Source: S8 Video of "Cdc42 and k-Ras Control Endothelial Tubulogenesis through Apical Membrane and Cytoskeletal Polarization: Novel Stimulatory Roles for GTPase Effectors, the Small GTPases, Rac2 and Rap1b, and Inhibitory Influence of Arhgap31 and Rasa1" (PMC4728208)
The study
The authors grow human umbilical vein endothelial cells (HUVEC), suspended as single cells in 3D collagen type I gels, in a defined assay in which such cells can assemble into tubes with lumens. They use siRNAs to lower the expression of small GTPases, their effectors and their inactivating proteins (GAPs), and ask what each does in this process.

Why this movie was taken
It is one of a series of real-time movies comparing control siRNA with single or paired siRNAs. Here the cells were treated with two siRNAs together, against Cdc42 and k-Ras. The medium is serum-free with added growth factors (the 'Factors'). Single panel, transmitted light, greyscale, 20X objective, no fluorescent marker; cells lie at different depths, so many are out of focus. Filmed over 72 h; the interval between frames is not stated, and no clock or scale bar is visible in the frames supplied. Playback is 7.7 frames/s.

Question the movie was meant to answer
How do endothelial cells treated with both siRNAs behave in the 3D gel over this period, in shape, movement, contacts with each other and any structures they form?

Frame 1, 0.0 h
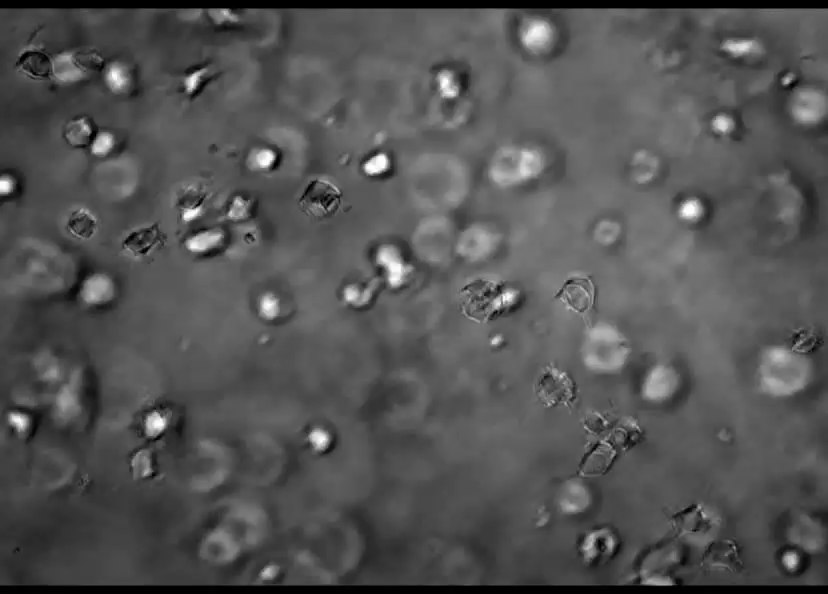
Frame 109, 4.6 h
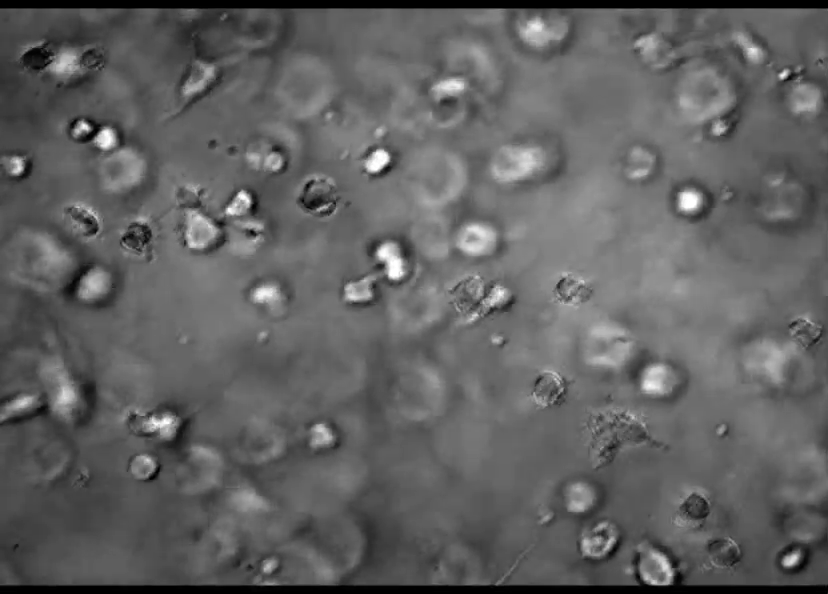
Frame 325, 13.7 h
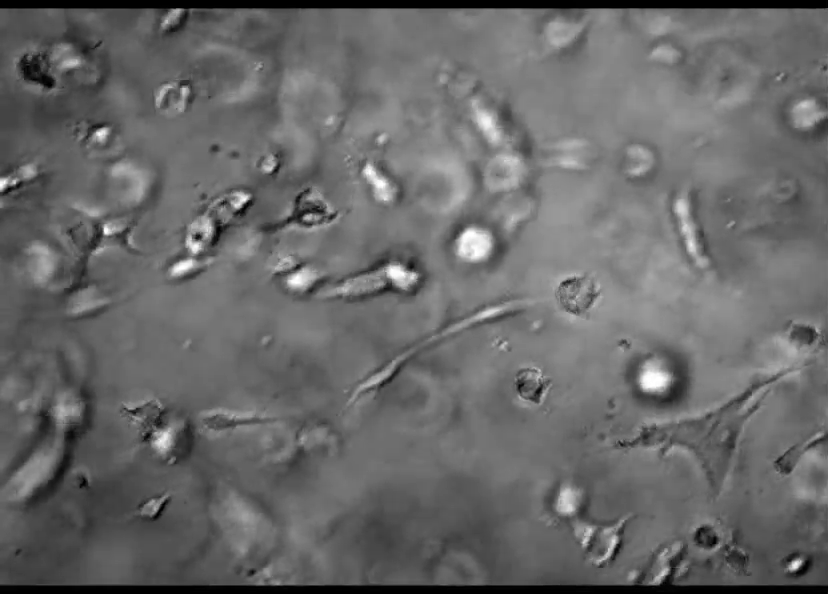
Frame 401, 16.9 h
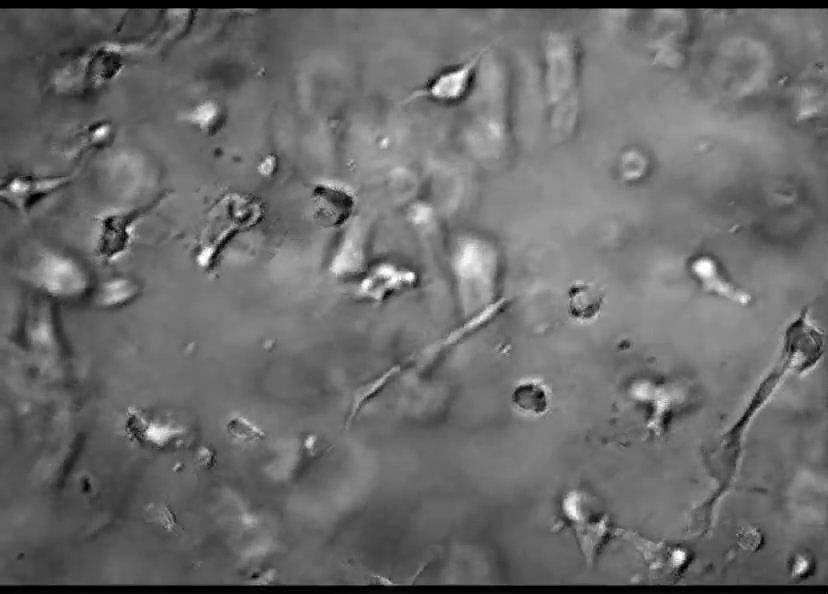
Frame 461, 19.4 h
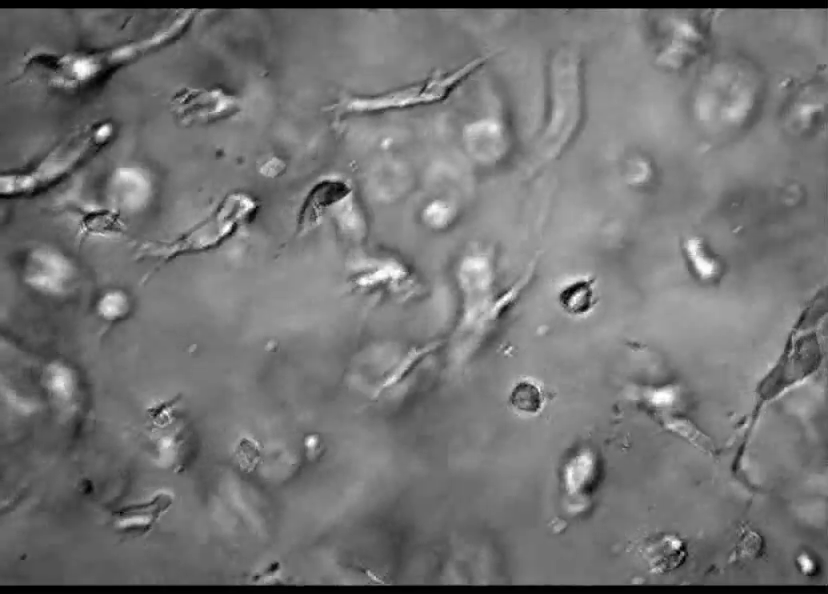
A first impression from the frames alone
A cell that stays round and nearly stationary for about two days sits where the branched hub later forms. Frames: a rounded, dark-edged cell can be followed at almost the same place from the early hours through about 55 h while neighbours move past. The hub assembles beside it from about 48.8 h. At 57.6-58.1 h its site gives rise to a narrow forked process, and later a small feathery, spiky structure remains there to 72 h while the arms shorten toward it. Inference: a quiescent cell could be activated by contact or traction from the hub, or an immobile cell or its remains could act as an anchor that captures passing processes. The notes mention the granular lower cell only after the hub formed and do not link it to the long-lived round cell.

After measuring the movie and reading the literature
A round cell died; neighbours moved its remains
The one round cell that seemed to rest for two days and then wake beside a branched cell cluster most likely died at about 30 h and broke open at about 48 h, and the forked arm seen at its place belongs to a neighbour that grew past its remains.

Two limits come first: the movie has no live/dead label, so death is inferred from form, and the one test of whether remnants attract processes came out negative in 5 of 5 movies.

The first reader saw a round cell sit still for two days and then apparently give rise to a forked arm of a branched hub. The cell is real, but this is one cell in one movie, and watched closely the story changes.

For about 15 h the cell is lively. It extends filopodia, touches neighbours and keeps changing outline (median change 0.46-0.54 per 1.1 h), and drifts about 35 px before settling at about 33 h. It condenses, and at about 30 h blebs violently. It is then round, granular and nearly unchanging, with change falling to 0.07 just before 48 h. At frames 1135-1138 it loses its bright rim and spreads into a pale ghost around granules. Local intensity spread did not register this; it rests on the frames.

The hub assembles beside this remnant. The forked process, the only one traced, starts at the hub's lower side at frames 1336-1372, runs along the remnant in the same focal plane and forks beyond it. It is most likely another cell's arm. The feathery structure at 72 h is best read as the granule clump left by the rupture. An awakened resting cell is not supported.

A weaker point remains. While the process lies over it, the remnant's bright granule shifts about 15 px and moves back, while a nearby ring moves no more than 2 px. Pulling is the likely reason, but matching fell to about 0.65 during the shift, the remnant had already changed by up to 7 px beforehand, and it did not end where it began. Traction and attachment are untested.

Do remnants collect branches? A k-Ras ring of granules had a cell on or touching it in 8 of 8 late frames viewed, but it was picked by eye and scored only 3 visits automatically. Around 19-36 static sites per movie, moving structures were no commoner than around shifted positions (all p at least 0.13), while busy sites scored 0.67-0.97. An earlier excess came from debris counting itself.

Fig 1, the figure with this siRNA pair, gives vessel area and fixed gels; the legend reports reduced motility and no lumens. Other figures were not opened. Blebbing death followed by rupture is well known (abstracts only). The result is ordinary: most likely a dead cell read as a resting one.

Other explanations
1. Quiescent cell activated by the hub. For: the fork appears at its site. Against: the cell blebbed and ruptured before, and the process comes from above while the remnant is still separate. 0.03.
2. Remnant captures processes. For: this remnant is in contact with processes for hours; one k-Ras granule ring, chosen by eye, has a cell on or touching it in 8 of 8 frames viewed from 1051 to 1705, though in 0 of 4 viewed from 250 to 1000 except a faint process near it at 1000. Against: around 19-36 static sites per movie, moving structures are no more common than at shifted positions in 5 of 5 movies (occupancy p 0.13-0.56; visits p 0.35-0.96; in main and Cdc42 visits were fewer than expected, p 0.957). The same measure scores busy sites 0.67-0.97. The k-Ras ring itself scores only 3 visits (occupancy 0.42), against 1-7 at four arbitrary points. One Cdc42 debris cluster is crossed in 1 of 5 frames viewed from 1255 on. An earlier version gave p<0.05 for occupancy in 4 of 5 movies but for visits in 0 of 5; it counted flicker of the debris itself. 0.07.
3. Reuse of a cavity in the gel. Guidance tunnels are named in the paper; collagen is not imaged, so untested. 0.15 as a contributing factor.
4. Chance overlap at another depth. Both are sharp together and the remnant shifts, but there is no z-stack. 0.1.
5. Rupture caused by an arriving neighbour. A process is nearby but not touching; one event, untestable.

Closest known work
Nearest opened: PMC4728208 (source, opened in part). Same cells and movie, guidance tunnels discussed; no single cell followed through death in what was read. Left over: one cell's timeline and one remnant's displacement.
PMC4350961 (opened, passages only): endothelial cells in 3D, dead cells mentioned; no remnants linked to branching.
Abstract openings only, not opened: PMC12384366 (blebbing, contraction, rupture in HeLa without labels; same morphology), PMC12401683 and PMC12697764 (secondary necrosis with membrane rupture after apoptosis; same kind of end), PMC12630036 (vessels along ablated channels; relevant to cavity reuse).
No paper found on endothelial remnants as branch anchors; the search covers PMC titles and abstracts only.

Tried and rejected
First ring track jumped, replaced by a fixed template. Whole-remnant template failed after contact (NCC 0.25-0.5), so only one granule was used. Local intensity spread did not mark the rupture. Occupancy at the remnant itself (0.999; 0.96 with 2 visits) rejected: it counts the remnant's own change. Apparent excess at static sites vanished when the site was masked.

